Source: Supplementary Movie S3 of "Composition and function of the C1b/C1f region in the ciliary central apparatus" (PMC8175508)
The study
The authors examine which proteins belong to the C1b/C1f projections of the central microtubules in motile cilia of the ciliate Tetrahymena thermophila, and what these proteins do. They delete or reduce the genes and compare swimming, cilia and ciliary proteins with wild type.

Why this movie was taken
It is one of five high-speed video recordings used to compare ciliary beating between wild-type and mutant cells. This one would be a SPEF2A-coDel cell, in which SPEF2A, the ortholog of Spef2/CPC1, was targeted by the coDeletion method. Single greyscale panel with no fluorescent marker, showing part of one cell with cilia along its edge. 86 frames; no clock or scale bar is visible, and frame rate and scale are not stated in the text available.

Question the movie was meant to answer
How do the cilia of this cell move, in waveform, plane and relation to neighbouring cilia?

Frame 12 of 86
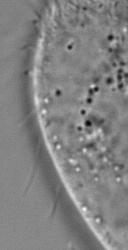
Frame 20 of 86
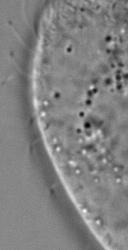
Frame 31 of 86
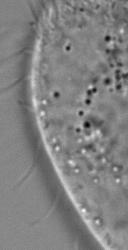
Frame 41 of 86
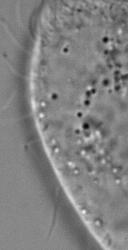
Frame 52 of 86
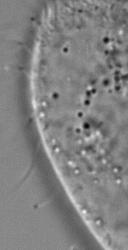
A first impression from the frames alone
The cell body moves in small steps at the beat rhythm, advancing during the upper cilia's recovery and pausing or slightly reversing during their power stroke. Seen: the notes called the granules nearly still, but in the sheets two well-separated granules stay almost level in frames 1-13, 20-32, 42-52 and 70-76. Both shift down the flank mainly in frames 13-20, 32-42, 52-59 and 76-81. Each step is a few percent of a cilium length. These are the intervals when the upper cilia's end-on points travel up the flank. Small returns seem to occur around frames 44-51 and 67-69. Established: at low Reynolds number, cilia moving one way push the body the other way at once, and a cell with many well-spread beat phases should feel nearly constant thrust. Inference: many unseen cilia may beat roughly in phase with the upper group, so the cell may keep more collective timing than the few resolved cilia suggest. Weakened phase spreading could give the same wobble.

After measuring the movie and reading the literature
One mutant cell rocks with its ciliary beat
In one Tetrahymena recording, probably of a SPEF2A mutant, the cell body turns in four small steps, about one per ciliary beat; this is what beating cilia could do to a nearly still cell and does not show that its unseen cilia beat together.

A ciliate held nearly still should be pushed back and forth by its own cilia unless their phases cancel. The first reader saw granules advance in steps and suspected that hidden cilia beat together. The steps are real in this one cell; the suspicion is not supported, and the cause is untested. The decisive checks, a glass-fixed reference, a view of the whole cell and a usable wild-type movie, are not available. The one test of cause that could be run failed: the six resolved cilia do not add up to the body's motion (r +0.10).

What is seen. All 14 granules tracked move together. A similarity fit shows the visible part of the cell turning about 3 degrees and shifting about 8 px down, in 4 steps with 3 small reversals. Rotation speed peaks at frames 15, 37, 57 and 76; smooth noise matched this rhythm in at most 1 of 2,000 runs, and two halves of the granule set agree (r 0.79). Stage translation cannot make rotation. Fast translation jitter after frame 53 is much weaker in the rotation and is probably vibration.

Five of six resolved cilium windows beat every 19-22 frames; one is slower, near 30. The phase claim is only partly right. In 8 of 8 comparisons the body peaks 2-6 frames after the upper cilia move up fastest, and in 4 of 4 beats before cilium D does. The lowest cilium moves with the body. At low Reynolds number a true lag is not expected, so the body may be answering a sum over many cilia, most out of view. That is inference.

Collective timing is not needed. One cilium has about 2% of the drag of a cell-sized sphere, so a net one to a few cilia could rock a free cell, more if it is squeezed. In a toy sum, 400 cilia of random phase leave a median of 17 cilium-equivalents. Oral membranelles remain a possible source.

The rocking repeats clearly in 0 of 4 other movies. CFAP69-KO, which lacks the same projection, shows irregular swings (R2 0.36-0.56 against 0.83). The wild-type track is unreliable and two movies are too short. Whether SPEF2A loss matters is unknown.

The source paper's text passages, Figs 2, 3 and 5 and both supplements describe rotatory strokes, collisions and slow swimming, not body rocking. Simulations already show within-beat speed changes and reversal (PMC8187229). What remains new is one measured Tetrahymena example.

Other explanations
1) Unseen cilia largely in phase with the upper group (first reader): about 10%. For: steady rhythm over 4 beats; A and B nearly in phase (r 0.88). Against: D, E and F differ in phase, C in period; body lags A and B in 8 of 8; size needs no synchrony.
2) Oral membranelles drive the rocking: about 10%; same physics, different source. For: the textured top region has the strongest zero-lag opposition of any single window (-0.63). Against: its per-beat lags scatter (-5, +2, -4, +2 frames), it is contaminated by the cell edge, and no oral apparatus is identified.
3) Stage vibration or frame timing as the cause of the steps: about 2%. For: it explains the fast jitter after frame 53. Against: rotation; no repeated frames.
4) Cytoplasmic streaming: about 3%. For: interior granules dominate the fit and residual grows slowly to 0.6 px. Against: near-rigid fit including granules near the cortex.
5) Weakened phase spreading caused by loss of SPEF2A: overlaps explanation 1 of best_explanation as a deeper cause; untestable without wild type.

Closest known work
Nearest opened: PMC8187229 (passages), simulated multiciliated swimmers whose speed varies within each beat, with forward power stroke and reversal in recovery when cilia are synchronous. Same: advance and reversal at beat rhythm. Differs: simulation, 5-60 cilia, free swimming, mainly axial speed. Left as new: only a measured in-plane rocking of one real Tetrahymena cell, probably SPEF2A-coDel.
PMC12517402 (passages): ciliary tip tracking in pipette-held Tetrahymena, 21 +/- 9 Hz; no body rocking in passages read.
PMC8531007 (one passage): helical swimming of Tetrahymena; oscillation is the helix, not the beat.
PMC7017328 (passages): Stentor glued to prevent body motion.
PMC8323821 (not opened, abstract): names cell-body rocking as a possible synchroniser in Chlamydomonas.

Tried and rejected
Ridge tracking was poor for the upper group and was replaced by kymograph motion-energy velocity. Shuffled-increment surrogates ignore autocorrelation and were replaced by AR(1) noise. A first wild-type track suggested a 14-frame rotation period; better tracking gave split-half r 0.16, so it was dropped. The sum of all six cilia did not predict body motion (r +0.10); adding D or the top window to A+B raised zero-lag opposition only from -0.21 to -0.44 or -0.46. Results against the reading: that sum, the 2-6 frame lag, cilium F moving with the body (+0.83), cilium C off rhythm, irregular lags of E and the top window, and no locked repeat in CFAP69-KO. Search covered open papers only.

